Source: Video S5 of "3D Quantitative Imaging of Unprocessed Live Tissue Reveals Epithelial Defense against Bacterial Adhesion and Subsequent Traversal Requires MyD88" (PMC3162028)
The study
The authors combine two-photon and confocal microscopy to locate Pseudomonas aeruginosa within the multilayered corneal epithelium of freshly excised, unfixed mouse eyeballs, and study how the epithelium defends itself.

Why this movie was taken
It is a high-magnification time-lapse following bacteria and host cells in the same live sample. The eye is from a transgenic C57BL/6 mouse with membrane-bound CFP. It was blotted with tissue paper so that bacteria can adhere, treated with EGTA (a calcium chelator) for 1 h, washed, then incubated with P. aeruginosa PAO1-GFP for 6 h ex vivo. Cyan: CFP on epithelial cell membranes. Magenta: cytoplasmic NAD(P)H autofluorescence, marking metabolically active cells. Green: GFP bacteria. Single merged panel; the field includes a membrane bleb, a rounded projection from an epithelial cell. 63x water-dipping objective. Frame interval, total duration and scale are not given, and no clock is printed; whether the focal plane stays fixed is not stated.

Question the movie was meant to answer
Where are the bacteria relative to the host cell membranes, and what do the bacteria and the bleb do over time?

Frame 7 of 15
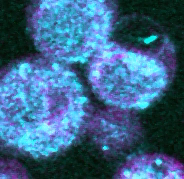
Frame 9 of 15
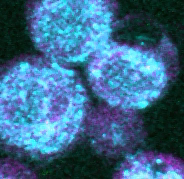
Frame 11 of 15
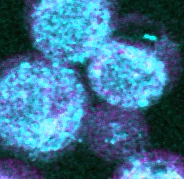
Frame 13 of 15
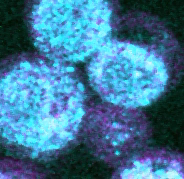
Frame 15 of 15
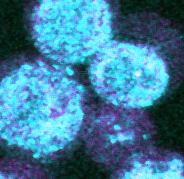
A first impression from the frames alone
NAD(P)H forms a shell around a still-dark lumen, so the bacterium's pocket may not be ordinary bleb cytosol. Seen: as the rim broadens, weak NAD(P)H and sparse CFP form an outer shell while the inner pocket stays dark for several frames. Known: NAD(P)H is soluble and partly enzyme-bound, so a pocket freely continuous with cytosol would be expected to carry some signal. Inference: the bacterium may sit in a separate lumen (vacuole, invagination or space between cells) surrounded by bleb cytoplasm, or in a bleb that lost its metabolites. A section sliding through a curved cap could also give this geometry.

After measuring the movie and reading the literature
Swimming bacterium's pocket lacks the host cytoplasm's glow
In one pocket in one live mouse cornea, where a bacterium swims, the natural metabolic glow is about as low as in fluid between cells while the host material round it glows, but one drifting focal plane cannot tell a watery bleb, a sealed compartment and a gap between cells apart.

This is one pocket in one movie, and the deciding tests cannot be run on it: there is no z-stack, cytosolic marker or extracellular dye. The idea of a separate compartment is therefore neither shown nor excluded.

What is seen is solid. A Pseudomonas bacterium, clear in 8 of 15 frames, lies each time in a dark pocket beside a rounded corneal cell. In 13 of 13 measurable frames the pocket has 14-29% of the NAD(P)H signal of its shell, above outside fluid. A neighbouring bleb-like body fills in the same channel, so dim cytoplasm can be detected. Between frames 9 and 13 the dark area falls from 12.6 to 3.5 um2 and the shell grows from 278 to 748 px; by frame 15 the pocket is nearly filled (scale estimated). A thin rim is present from frame 1, so the shell thickens rather than appears.

The filling material is richer in NAD(P)H relative to CFP than the starting rim (0.67 to 1.1-1.3), as expected for cytoplasm rather than a glancing cut through one membrane.

Several measurements go against a sealed lumen. The pocket is no brighter than a known gap between cells in any of 13 frames, so an extracellular space fits too. The NAD(P)H rim lies outside the CFP rim in frames 1-4, but this fades in frames 5-10 and occurs at other cell edges; the two signals come from different excitation modes and may be focused at different heights. No inner CFP line marks the shell later.

The growth of the shell need not be an event in time. CFP in the left cell rises about 70%, its texture loses its likeness to frame 1, and signal spreads across the field. I infer focus drift, with swelling as alternative. A toy model allows drift to close the pocket without any enclosed vacuole.

The paper prints frame 1 as Fig 3B and reports swimming in the bleb, but I found no comment on the dark lumen or shell; Fig 2 does not resolve it. The nearest opened paper reports acidic vacuoles inside blebs in culture. Others describe low-viscosity blebs without cytoskeleton and swimming in blebs but stationary apparent vacuoles in cornea. Two earlier bleb papers could not be opened.

Verdict: a real but single observation. A watery bleb beside clear cytoplasm, with drift, is likeliest (50%), then a gap between cells (20%) and a true enclosed lumen (15%).

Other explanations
1. Extracellular gap between cells, roofed by a bleb, about 20% (raised after). For: the pocket is no brighter than a known cell gap in 13 of 13 frames; it borders at least two cells; the paper sees motile bacteria between cells. Against: thin rim closes it in early frames; bacterium in the pocket in 8 of 8 clear frames, which a nearly closed gap would also allow.
2. True separate lumen (vacuole or invagination) inside a cytoplasm-filled bleb, about 15% (lowered). For: dark lumen, red rim outside green in frames 1-4, outer edge nearly fixed while the lumen closes. Against: offset fades in frames 5-10, could be an axial two-photon/confocal mismatch, and occurs at other edges; no inner CFP line later; apparently vacuolar P. aeruginosa in vivo were stationary while those in blebs swam.
3. Lumen shrinks or refills in real time at a fixed plane, about 10%. For: outlines move little. Against: field-wide changes.
4. Display, bleaching or tangential-membrane artefact, about 5%. Against: outside red stable at 5.0-6.2, shell red does not fall, filling is CFP-poor; a hollow thin-wall model closes only while its outline shrinks. Display clipping of very dim signal is not fully excluded.

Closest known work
Nearest opened: PMC3776860 (passages): LysoTracker-negative bleb niches occasionally contain LysoTracker-positive vacuoles with bacteria. Same: compartment within a bleb. Differs: cultured cells, acidic vacuoles, no NAD(P)H.
Others opened (passages): PMC8853526, stable low-viscosity blebs with swimming; PMC6703432, bleb niches devoid of cytoskeletal structures, swimming there and twitching in cytoplasm; PMC9765609, mouse cornea in vivo, swimming in blebs and stationary apparent vacuoles; PMC3136453, two-photon NAD(P)H signal inside Chlamydia inclusions, same readout and opposite lumen result.
Not readable: PMC2346716 and PMC3213052, earlier bleb papers that could already describe bleb contents.
Left as new: only the measured low NAD(P)H signal of the pocket relative to its surround, in one case.

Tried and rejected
- Inner-membrane test by rim offset: 2-3.5 px in frames 1-4 only, 0-2 px in 5-10, and other edges also offset; not used as proof.
- CFP-like strip on the lumen floor: GFP bleed or bacterial motion not excluded.
- Lateral drift: at most 0.2 px.
- Hole-filling segmentation failed when the rim broke; fixed threshold used.
- Extracellular-gap control: pocket not brighter than the gap, which weakened the vacuole reading.
- Automatic bacterium peak in frames with weak GFP picks pocket-edge signal; those frames were not counted.
- Toy section models use my own shapes.
- Literature searches gave no report of NAD(P)H-poor bleb lumens.

